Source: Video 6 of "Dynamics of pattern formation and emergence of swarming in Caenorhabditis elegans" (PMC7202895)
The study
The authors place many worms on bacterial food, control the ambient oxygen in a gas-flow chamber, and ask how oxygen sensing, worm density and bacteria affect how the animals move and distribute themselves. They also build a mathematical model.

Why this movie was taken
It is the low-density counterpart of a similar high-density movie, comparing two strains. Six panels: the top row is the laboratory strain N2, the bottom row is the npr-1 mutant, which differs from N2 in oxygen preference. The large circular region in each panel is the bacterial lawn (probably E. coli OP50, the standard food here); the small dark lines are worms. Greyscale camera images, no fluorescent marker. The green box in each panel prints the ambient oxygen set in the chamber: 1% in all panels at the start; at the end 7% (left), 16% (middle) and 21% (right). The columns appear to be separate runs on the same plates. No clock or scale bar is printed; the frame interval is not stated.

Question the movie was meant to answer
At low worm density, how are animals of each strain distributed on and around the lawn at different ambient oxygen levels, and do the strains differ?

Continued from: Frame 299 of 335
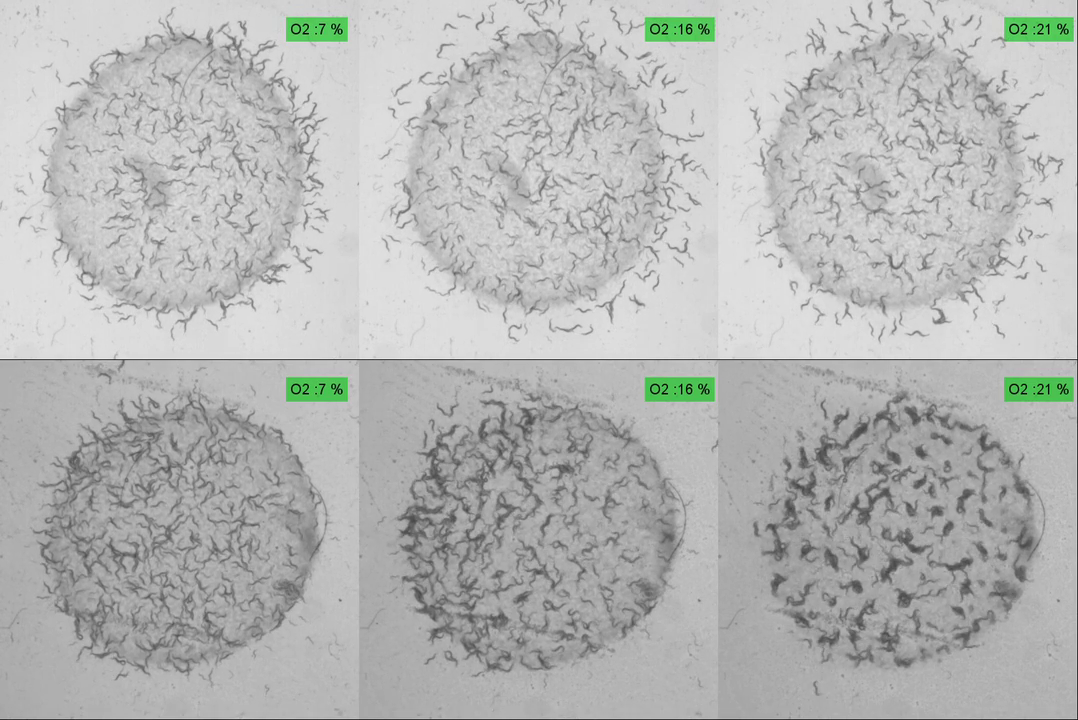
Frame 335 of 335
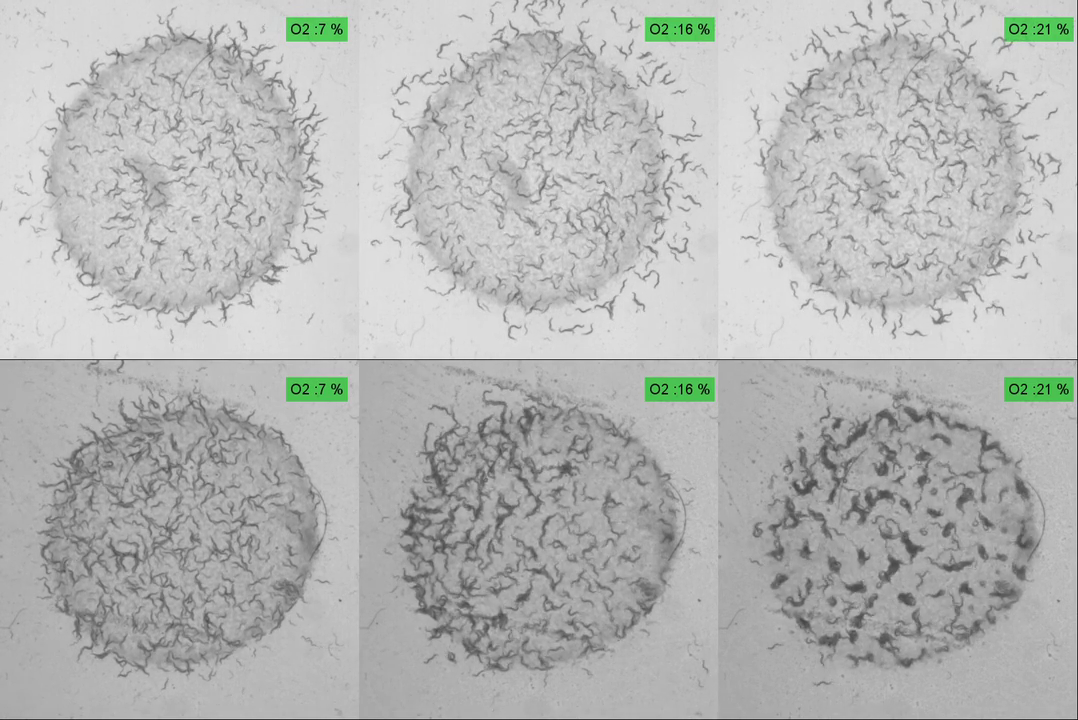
The npr-1 clumps in 21% oxygen have reached a near-steady, dynamic state: the spaced pattern holds while worms still rearrange within it, moving more than worms in the other five panels. Below the lawn's centre, neighbouring clumps link into a diagonal chain that thickens and lasts to the end, so not every chain breaks as quickly as the last note implied. Trapping where oxygen is slightly lower could maintain the groups, with contact cues possibly helping. Many clumps line the rim from inside, but they form no continuous ring.

In 16%, strands on the crowded flank thicken a little more, while 7% keeps its mesh. The final order, 21 over 16 over 7%, fits URX-RMG drive rising with oxygen when NPR-1 is absent, although starting density differed between runs. Use of bare agar follows the same order in reverse: about 8, 16 and 21% of npr-1 worm area lies beyond the rim.

N2 worms remain dispersed and nearly still in all three gases, with about 30% of their area beyond the rim, apart from rare contacts such as the lasting knot there. NPR-1 activity probably weakens their response, but density matters too: in the authors' high-density movie N2 also forms a coarse network at 21%.

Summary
Worms and bacteria consume oxygen that diffuses into the lawn, and worms steer by the oxygen they sense. In other work, about 1% oxygen drives fast escape movement in both N2 and npr-1 worms by a route that does not need URX or RMG (PMC9249223), whereas URX-RMG signalling drives avoidance of 21%, and active NPR-1 in N2 damps it. No clock is printed, so times are frame numbers. At 1% (frames 1–85) both strains roamed, and small knots formed and dissolved. The setting rose at frame 86, yet worms kept roaming and then shifted outward over the rim (about 107–131). Between about frames 115 and 150 both strains nearly stopped, earlier in richer gas and earlier in npr-1 than N2. Only then did npr-1 worms associate: bundles in 21% and strands in 16% by frame 173, compact clumps in 21% by 257, a spaced pattern held to 335. They also withdrew from bare agar in 16 and 21%. The 7% npr-1 worms kept a mesh and N2 stayed dispersed. Trapping where oxygen is slightly lower, or contact cues, could have built the clumps; local oxygen was not measured.

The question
The movie answers this clearly for the final distributions and partly for their cause. At 1%, both strains are dispersed and mobile, with N2 further out: 15–25% of visible worm area lies beyond the rim, against roughly 7–13% in npr-1. After the rise both settle. At 7%, both remain dispersed. At 16%, npr-1 worms form strands, thickest on one flank; at 21% they form many small clumps across the lawn (frame 335). N2 stays mostly separate at every level, with about 30% beyond the rim, against 21, 16 and 8% for npr-1 at 7, 16 and 21%. Neither strain forms a continuous border ring. The strains therefore differ most at 21%, in both clumping and confinement to food. Each panel is one run and starting densities differ, so dose dependence needs replicates; in the authors' high-density movie N2 also forms a network at 21%, so density matters too.

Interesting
1. Both strains stop, not just the mutant, and the stop lags the gas: half of the worm pattern persists over five frames from about frame 118–124 in npr-1 at 16 and 21%, but only from about 137 in N2 at 7%. The high-density movie shows the same strain and gas order. Recovery of lawn oxygen out of the hypoxic range would explain this; a different oxygen threshold in npr-1, or plate differences, could explain the strain gap. The stop is clear, its cause uncertain; measure oxygen at the lawn surface while tracking speed.

2. Clumps at 21% grow from slow worms and stay small and spaced instead of merging (frames 173–335). The range of oxygen depletion, or the supply of nearby worms, may set the spacing. The pattern is clear, but might still coarsen later; vary worm number and lawn thickness, film longer, and compare spacing with a diffusion model.

3. Worms first spill outward after the gas rises, then only npr-1 comes back, most in 21%. Bare agar may re-oxygenate first and attract hypoxic worms, then become too oxygen-rich for npr-1. I am moderately sure, because all three npr-1 runs shift out but the return is graded and absent in N2; test it with npr-1 worms lacking gcy-35 and with oxygen probes on and off the food.

